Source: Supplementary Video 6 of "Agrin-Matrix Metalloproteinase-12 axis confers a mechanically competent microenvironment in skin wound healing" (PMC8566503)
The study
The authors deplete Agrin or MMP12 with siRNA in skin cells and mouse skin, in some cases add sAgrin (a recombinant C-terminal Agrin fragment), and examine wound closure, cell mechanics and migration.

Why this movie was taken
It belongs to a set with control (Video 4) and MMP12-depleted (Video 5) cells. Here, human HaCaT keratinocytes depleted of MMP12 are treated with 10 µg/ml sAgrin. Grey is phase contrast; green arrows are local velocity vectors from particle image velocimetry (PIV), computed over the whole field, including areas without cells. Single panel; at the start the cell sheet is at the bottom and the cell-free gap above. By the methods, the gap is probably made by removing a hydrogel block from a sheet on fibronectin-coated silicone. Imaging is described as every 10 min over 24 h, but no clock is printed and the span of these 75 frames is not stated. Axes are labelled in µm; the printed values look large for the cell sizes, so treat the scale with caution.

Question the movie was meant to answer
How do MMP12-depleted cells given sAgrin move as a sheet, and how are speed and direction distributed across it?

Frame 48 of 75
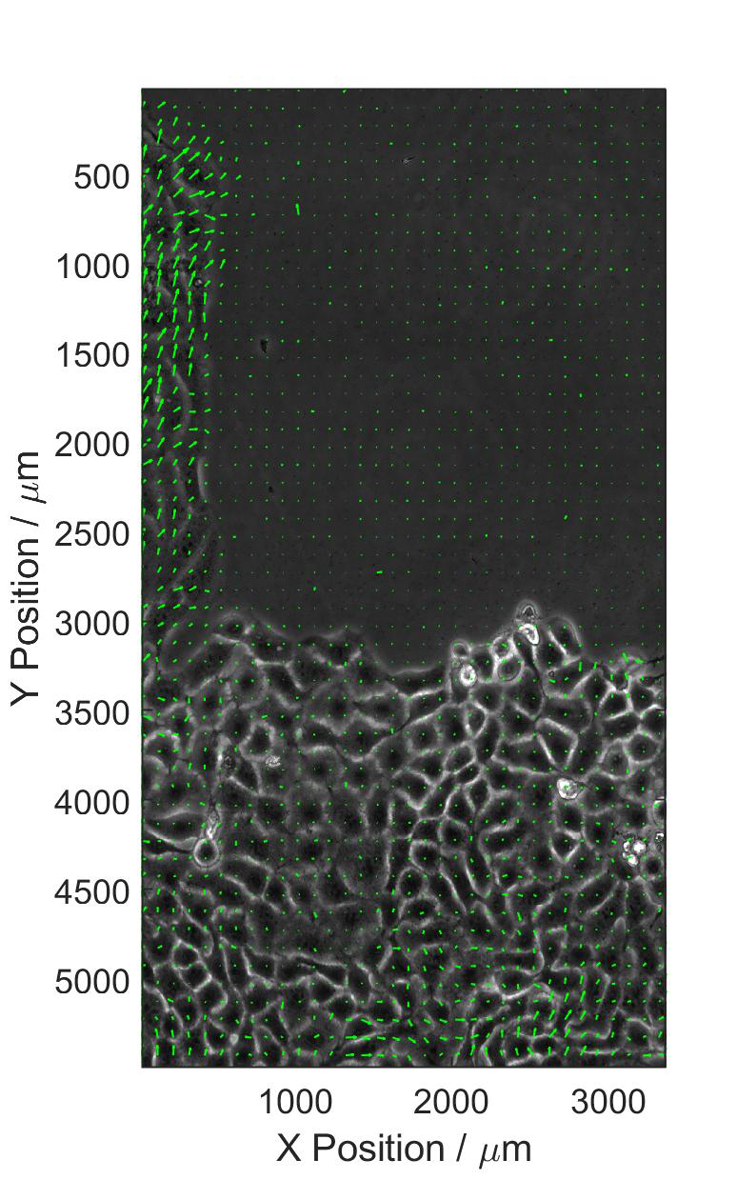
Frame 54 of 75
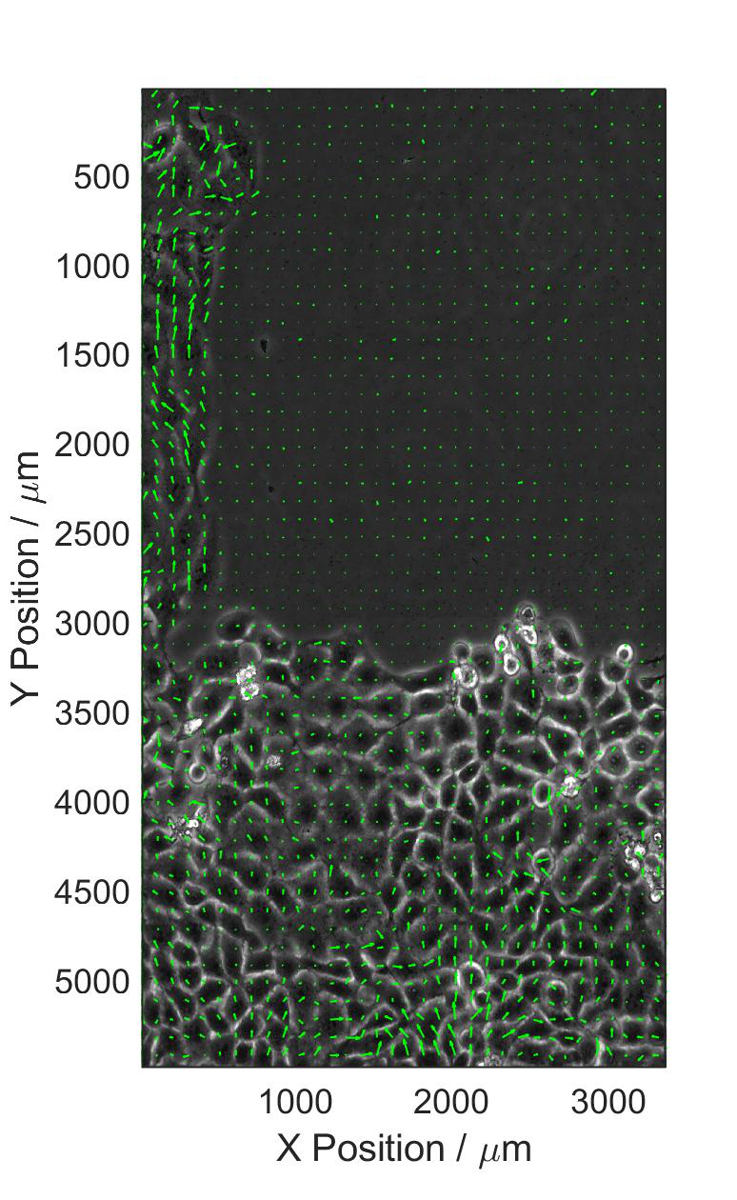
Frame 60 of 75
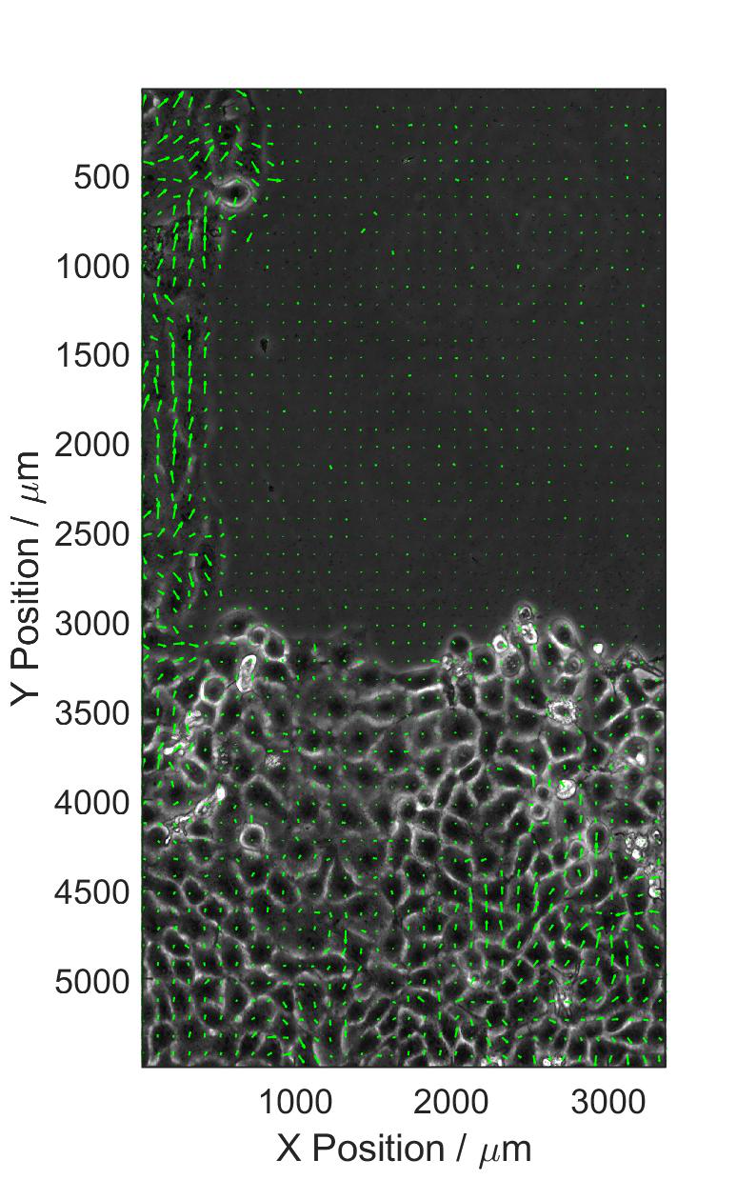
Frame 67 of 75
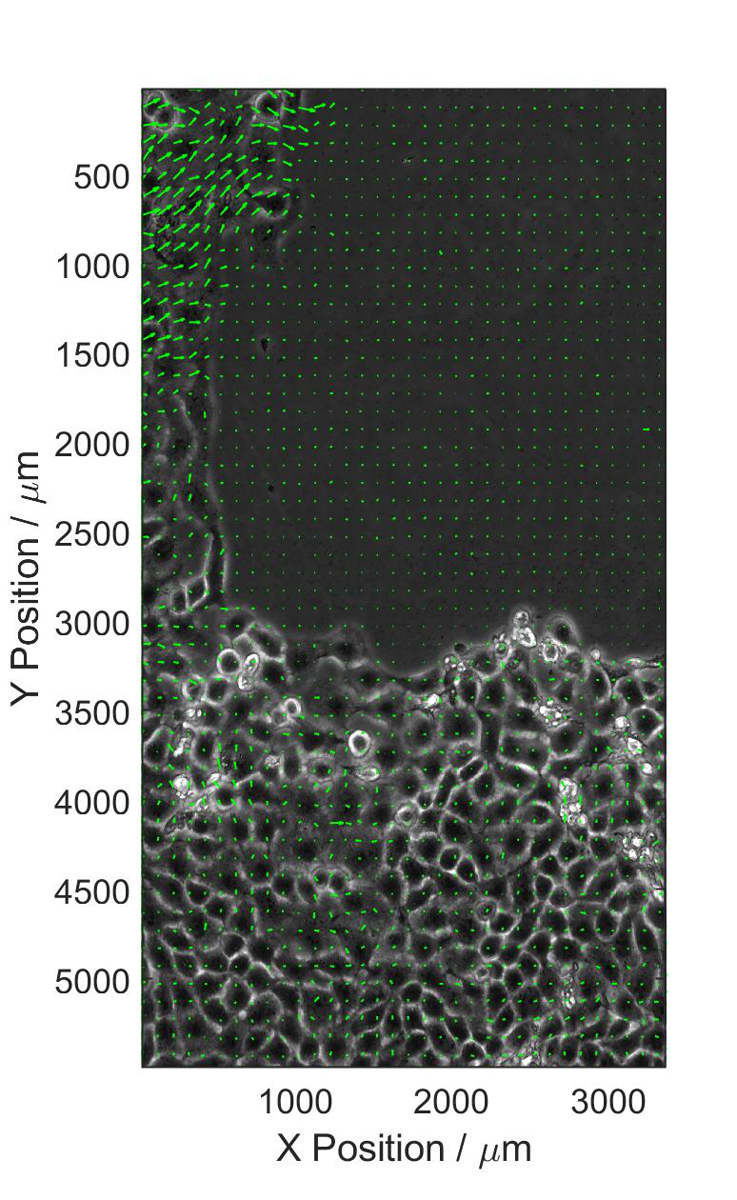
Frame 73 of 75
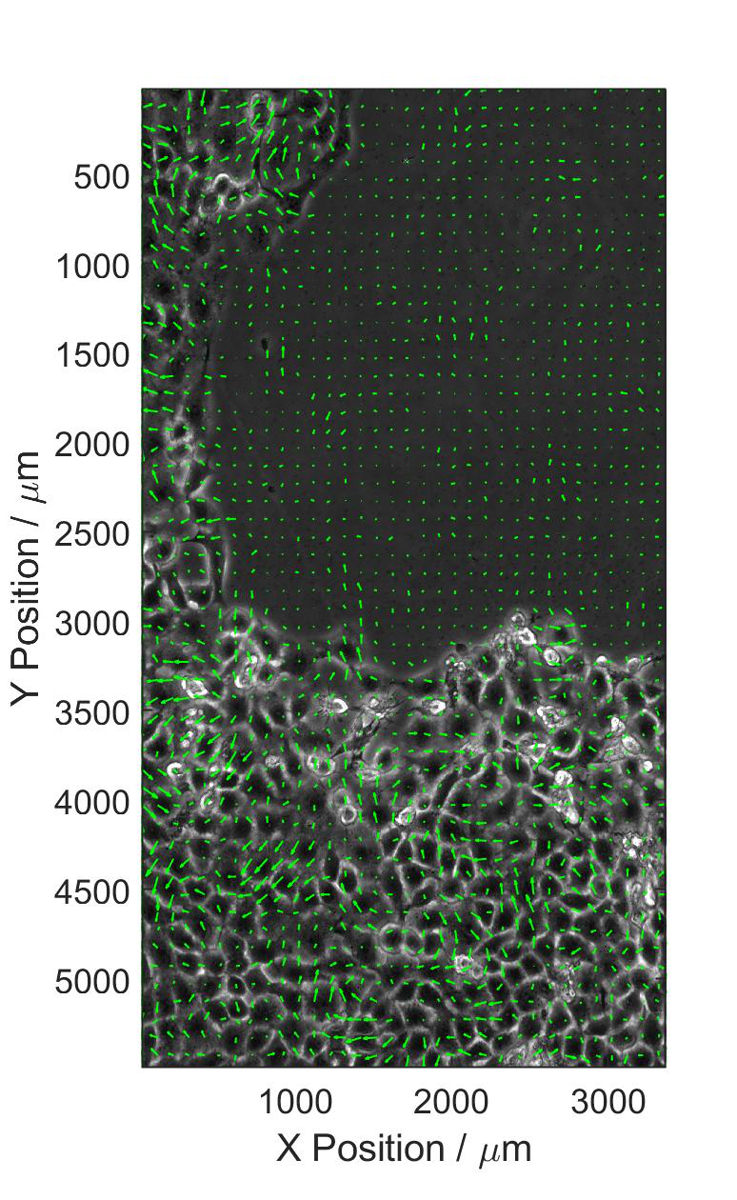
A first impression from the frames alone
A band of margin-parallel cells lies where deep gapward flow dies out. Seen: from about frame 43, small cells behind the flat middle rows include a band elongated parallel to the gap, with similar alignment recurring there up to about frame 70. Gapward vectors in frames 43-60 are strong behind or beside this zone and weak in front of it. Inference: fast cells pushing on slow ones would shorten the tissue along the flow and leave cells elongated across it, so this could be a compression boundary. That would explain why deep motion never reaches the margin. Growth-driven crowding is an alternative.

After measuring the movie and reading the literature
One local row of cells aligns across flow
In a wounded skin-cell sheet lacking MMP12, one short row of about 5-7 cells turned parallel to the wound just as deeper cells began moving toward it, but only 2 of 5 measured squeezed zones showed such alignment, so squeezing is not established as the cause.

The question is whether, deep behind the stalled wound edge, a band of cells lies parallel to the gap where flow from behind dies out, and whether compression made it. No test of stress or cause was possible, and the counts do not favour compression strongly.

A band exists, but it is one row of about 5-7 cells in one movie. With arrows removed, edge orientation in that row (y 868-905, x 110-260 px) is neutral or gap-perpendicular until frame 42, turns margin-parallel at frame 43 and strengthens to frame 70 (Q -0.03 to +0.45). In frames 57-72 it is the strongest margin-parallel patch searched, though partly chosen after looking. The measure finds the margin and the vertical flank and nothing in the empty gap. Rows in front and behind are unaligned. Segmented cell shapes shift the same way only marginally, and that segmentation barely detected the margin control. The row lines one very large flat cell.

The flow claim is half right. Deep flow turns gapward at about frame 43 and falls from 0.93 to zero across the row in frames 43-48. In frames 49-60 it crosses the row and fades further forward. The row is therefore not a barrier that explains the still margin.

Compression fits the onset: frames 43-54 shorten the zone by 10% along the gap axis and widen it by 8%. Across boxes, orientation change follows strain anisotropy weakly (rho 0.14, permutation p 0.004). Several results go against it. Alignment keeps rising in frames 55-72 with no strain. A 20% shortening in frames 25-36 left no lasting band. Orientation tracks neither divergence nor anisotropy, and cell area in the row does not shrink.

In MMP12-depleted cells without sAgrin (Video 5), the deepest zone turns margin-parallel (Q to about +0.2) while shortening 22%, but it touches the image edge, and two zones in front shorten 15-21% without aligning. Together, 2 of 5 shortened zones aligned. The moving rescued sheet (Video 3) has gap-perpendicular cells; control Videos 1 and 4 were not measured.

Packing along the large cell's border is as likely as compression; crowding after division may add. The source paper reports velocity, traction and reduced fluid-like migration, without an orientation or compression map in what was checked. Rear compression along the closure axis is described in another gap-closure system (PMC13404738). What is seen is a real local row; its cause is untested.

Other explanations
1) Neighbour geometry (about 35%): the row lines the lower border of one very large flat cell or cell group (x about 110-250, y 820-870) visible about frames 37-68. For: one row only, persistence and growth after flow stops, weak cell-shape signal, bright straight border. Against: the border is there before Q turns positive, and onset coincides with flow reversal. Not separately tested.
2) Crowding by division (about 18%): four compact bright cells, possibly daughters, sit in this row at frames 36-37 (inferred). Density at y 880-940 rises from 9.4 (37-42) to 12.2 (49-54) per 1e4 px2 (crude). Against: median area in the row does not fall (874 to 776-1009). Divisions were not counted.
3) Chance, halo contrast or selected location (about 12%): other boxes reach Q 0.3-0.44 at other times, such as y 740-760 at the left edge in frames 31-46, before or unlinked to deep gapward flow. Against: empty-gap control near 0 and 30 frames of steady rise.

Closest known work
Opened by passages: PMC13404738 (2026 preprint), mm-scale gap closure in MEC1 epicardial monolayers. Same: growth-driven compressive stress, rear control cells compressed slightly in the radial (gap) direction, deformation split into cell elongation and intercalation. Differs: other cells, circular gaps, a moving margin, and no single row at a flow stop. What is left as new: only the setting (stalled MMP12-depleted HaCaT sheet) and a local row next to a large flat cell.
Abstract only: PMC11378474 (review, compressive stress to jamming or extrusion), PMC11459176 (model, nematic order from shear-aligning flow), PMC9276766 (colliding monolayers), PMC7591531 (front cells elongate).

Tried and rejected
Sheet-wide or flank-wide band: rejected. Band as the place where flow stops throughout: rejected, true in 1 of 3 blocks. Arrow-grid artefact: rejected by the empty gap. Segmentation as decisive test: underpowered. Site Q against divergence: no correlation. Video 5 as clean support: narrowed, because 2 of its 3 shortened zones do not align; its PIV was integer-pixel and duplicate frames were dropped. Frames 74-75 excluded, cells absent. One processing run gave no output. Videos 1 and 4 not measured.

